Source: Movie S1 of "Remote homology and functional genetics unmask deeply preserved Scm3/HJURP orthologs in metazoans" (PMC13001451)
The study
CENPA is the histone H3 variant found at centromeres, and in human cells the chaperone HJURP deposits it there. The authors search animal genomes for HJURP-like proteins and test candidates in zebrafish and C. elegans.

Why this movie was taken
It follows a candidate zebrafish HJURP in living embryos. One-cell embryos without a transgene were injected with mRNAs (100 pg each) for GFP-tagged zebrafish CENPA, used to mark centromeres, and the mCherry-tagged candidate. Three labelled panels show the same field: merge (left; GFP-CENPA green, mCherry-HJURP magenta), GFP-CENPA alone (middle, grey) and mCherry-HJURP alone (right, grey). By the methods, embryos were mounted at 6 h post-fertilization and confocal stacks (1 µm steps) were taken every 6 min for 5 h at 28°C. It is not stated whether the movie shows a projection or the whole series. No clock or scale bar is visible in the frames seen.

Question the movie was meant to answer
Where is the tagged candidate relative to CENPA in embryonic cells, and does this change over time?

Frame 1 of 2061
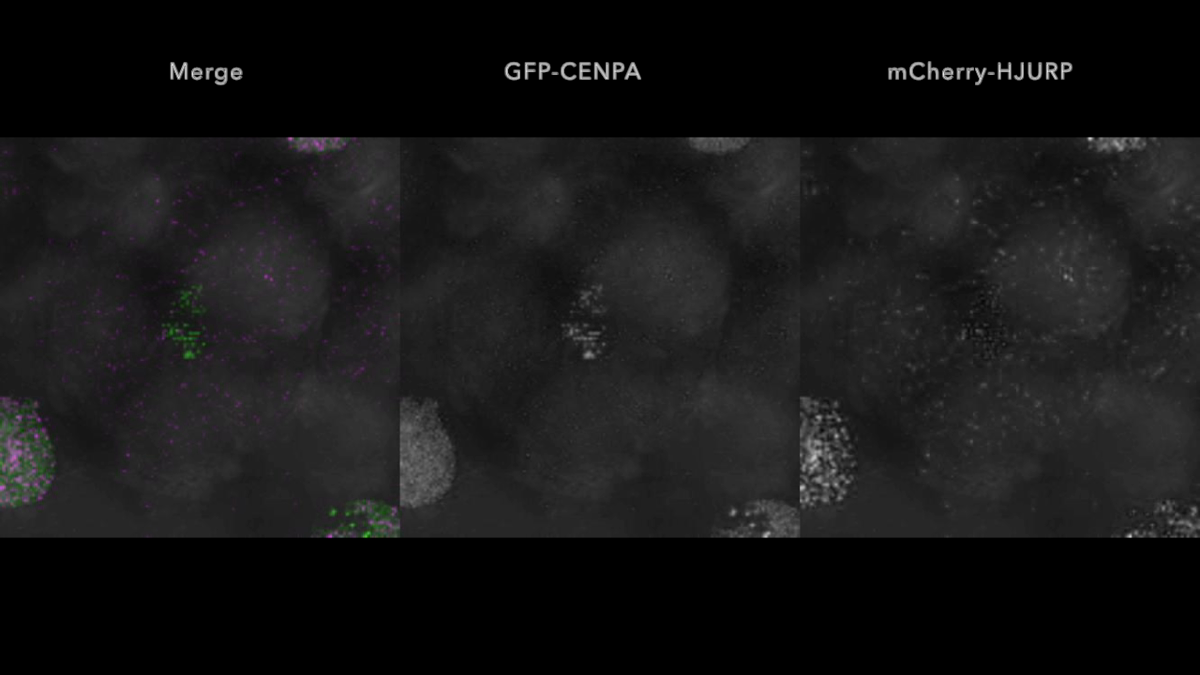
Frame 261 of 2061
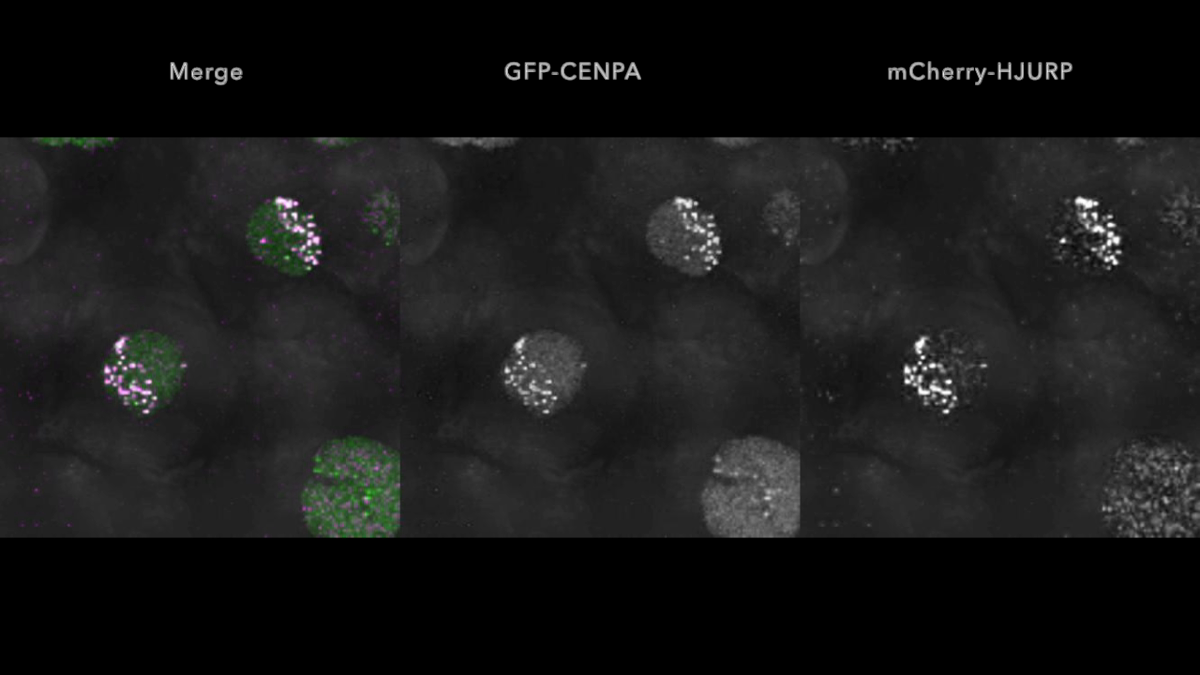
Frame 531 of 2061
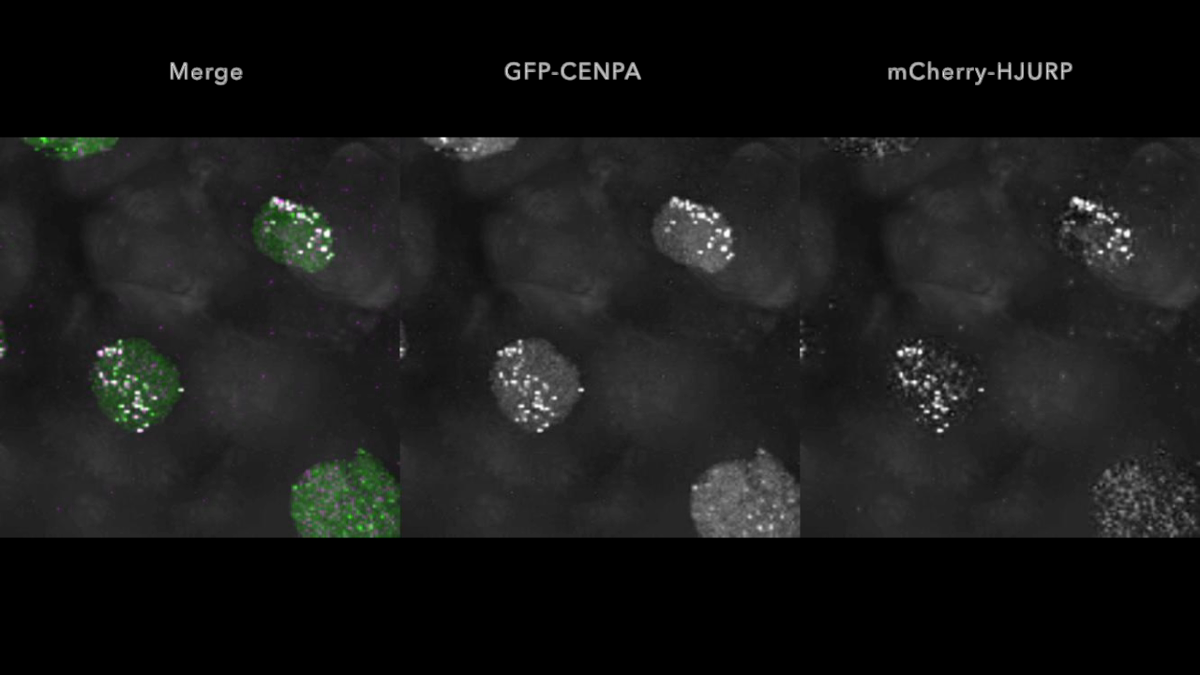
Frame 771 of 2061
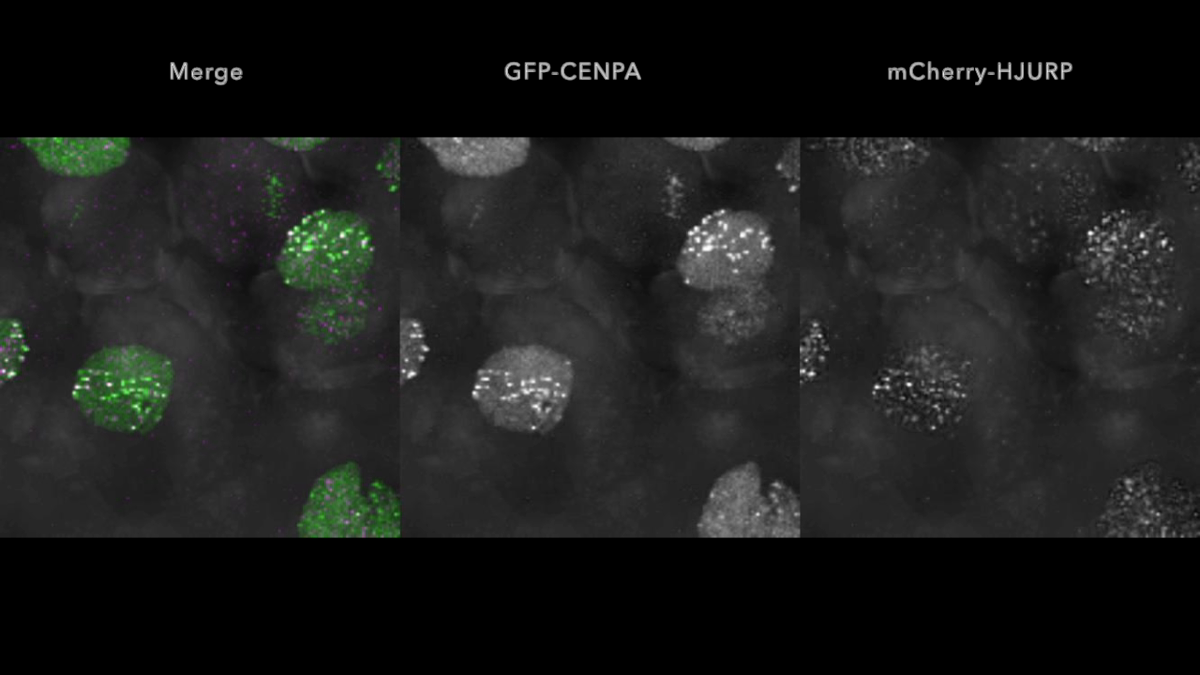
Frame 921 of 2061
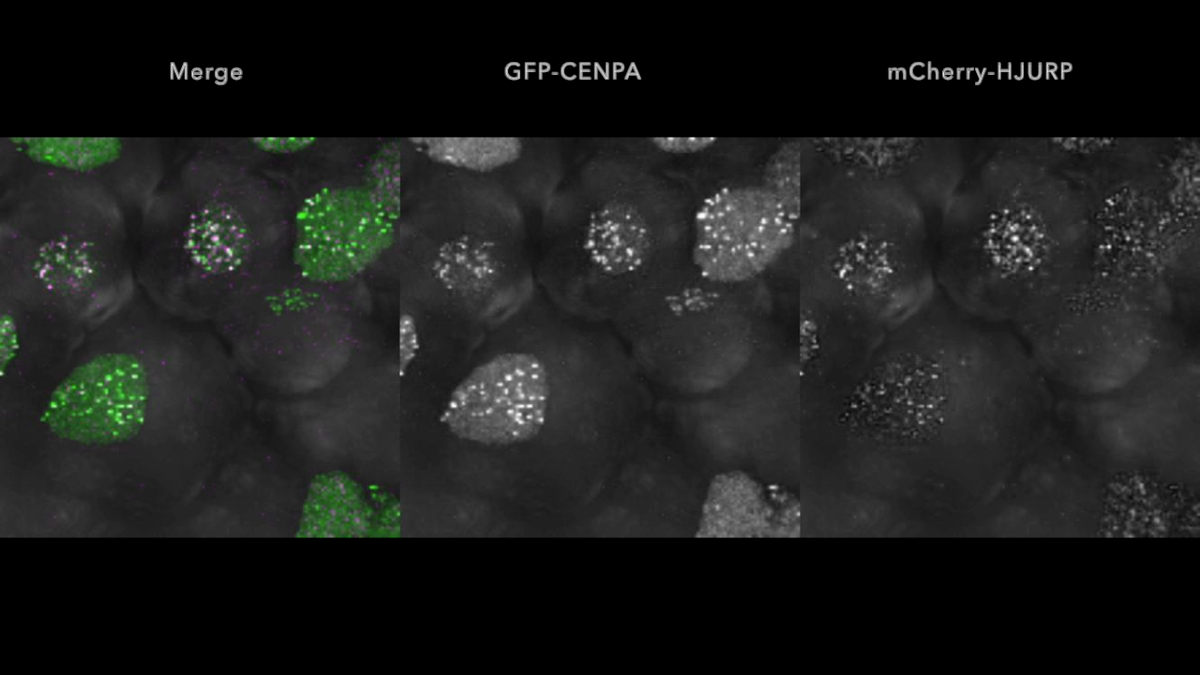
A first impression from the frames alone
CENPA focus brightness may record whether a cell has left mitosis since the tagged proteins accumulated. Seen: nuclei first met in the dispersed-HJURP state hold much diffuse CENPA but weak foci. The lower-right nucleus stays that way throughout, without dividing or concentrating HJURP on foci. Cells seen leaving mitosis gain bright foci during the HJURP phase, even when diffuse CENPA has barely refilled the nucleus. Known: human CENPA is loaded mainly in late telophase and early G1. Inference: free CENPA does not load without mitotic exit, so focus brightness could report a cell's last G1 relative to mRNA injection. Optical depth and overexpression are alternatives.

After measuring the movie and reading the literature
Centromere protein brightens only after division
In one living zebrafish embryo, tagged centromere protein brightened at centromeres just after division in all six newborn nuclei measured and then did not build up further in the two followed longest, but whether a dim nucleus records a missed division was not tested.

What is missing comes first. The claim that a dim nucleus records a missed mitotic exit needs nuclei of known birth, a cell-cycle marker, full depth, and blocked mitotic entry. None is available: one movie, one embryo, overexpressed proteins, no control film.

Human CENPA is replaced at centromeres as cells leave mitosis. What is seen here fits that rule. The film holds about 70 distinct images. In 6 of 6 newborn nuclei from 4 divisions, CENPA foci rose several-fold within a few images of chromosome separation, as HJURP came onto them. In daughter N1 foci reached 68 when nuclear CENPA was hardly above anaphase level, then 104. Both surface daughters, followed to the end, then stopped: HJURP left (about 122 to 20), diffuse CENPA rose about 45%, and foci fell slightly. One subset, N2's lower-ranked foci, rose a little longer before flattening.

The lower-right nucleus is a single case. For 67 images it showed no mitosis and no HJURP on foci. Its diffuse CENPA was at least that of the daughters and rose, while foci stayed under half theirs: below 70 in 61/61 images in an area-matched disc, against 0/61 and 2/61 for the daughters. Focus width was alike, so blur is not the likely reason; centromeres outside the stack remain possible.

What is inferred. The likeliest cause is loading limited to the post-mitotic window, with stable retention. That is known: a review ties it to mitotic exit in human cells and fly embryos, and human cells leaving quiescence deposit CENPA only after their first mitosis. The source paper reports HJURP at centromeres in 16/25 interphase nuclei and shows one pair of stills; I found no plot of CENPA gain.

The history reading is only partly supported. All cells had left many mitoses since injection, so at most the last well-supplied G1 could be recorded. Only two divisions (P, P2) were seen from interphase through to daughters; both nuclei were dim before, as history or late-cycle loss would each predict. Nucleus Q is dim near the end of the film, when it might be expected to be bright. On rechecking, Q was not the mother of a later division as I first wrote, and its own birth is unseen. The top-left nucleus is dim early, but its identity is lost before bright foci appear there.

Verdict: a clear view of a known rule in a new animal, with the record idea untested. Photoconverted CENPA with PCNA in nuclei tracked from birth would decide it.

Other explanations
(a) Optical depth or truncated stack: for LR about 0.15. Its diffuse signal equals or exceeds N1/N2 and focus width is alike, but one-sided centromeres beyond the stack or field edge could be missed. For deep P, P2, Q about 0.35.
(b) CENPA at centromeres falls in S/G2, so dim = late cycle rather than old history: about 0.35. For: both nuclei seen before their division (P, P2) were dim, and Q is dim. Against: N1/N2 lose only about 8-20% over about 50 images, but neither divides in the movie.
(c) Cell type: LR is large and lobed and may be surface layer or yolk nucleus: about 0.3, compatible with the main view; no marker.
(d) Overexpression alters loading: about 0.25 contribution; no control.
(e) Saturation hides a later rise in N1/N2: about 0.1; LR has no saturation, N1/N2 lower ranks do not rise steadily.
(f) Motion or depth dims mitotic foci and exaggerates the gain: partly; P and P2 are dim in interphase too, but deeper than N1/N2.

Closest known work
Nearest, opened (passages): PMC13064892. Human RPE1 cells leaving quiescence do not deposit CENP-A in the first G1, only in the G1 after the first mitosis: same 'needs a mitosis' result with a proper history control; differs in cells and method. It also cites slow loading in quiescent cells (Swartz 2019, Saayman 2023), a limit on 'no loading without exit'.
PMC12296988, opened (passages): review; assembly coupled to mitotic exit in human cells (Jansen 2007) and Drosophila embryos (Schuh 2007), G1-limited, stably retained, halved at S phase. Same rule; species and assay differ.
PMC2064054 (id from memory): could not be opened.
PMC3093364 and PMC6769019: abstracts in search only.
Left as new: the gain and plateau seen live in zebrafish embryo nuclei, plus one dim non-dividing nucleus. My searches gave no zebrafish live-loading paper.

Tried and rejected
My own error, corrected: I first treated Q as the mother of the chromosomes at k62. A closer look shows Q still overlapping N1 at k60-61, about 100 px away, so those chromosomes are another cell (V) and Q was not seen to divide. P and P2 links held: same cell body, nuclear HJURP dispersing before chromosomes appear. Focus width does not explain LR dimness. LR cropping/size does not: area-matched disc agrees. Top-left nucleus after k36 discarded for lost identity. P2 daughter to Q link through k43-54 too weak. First segmentation run failed and was rerun.

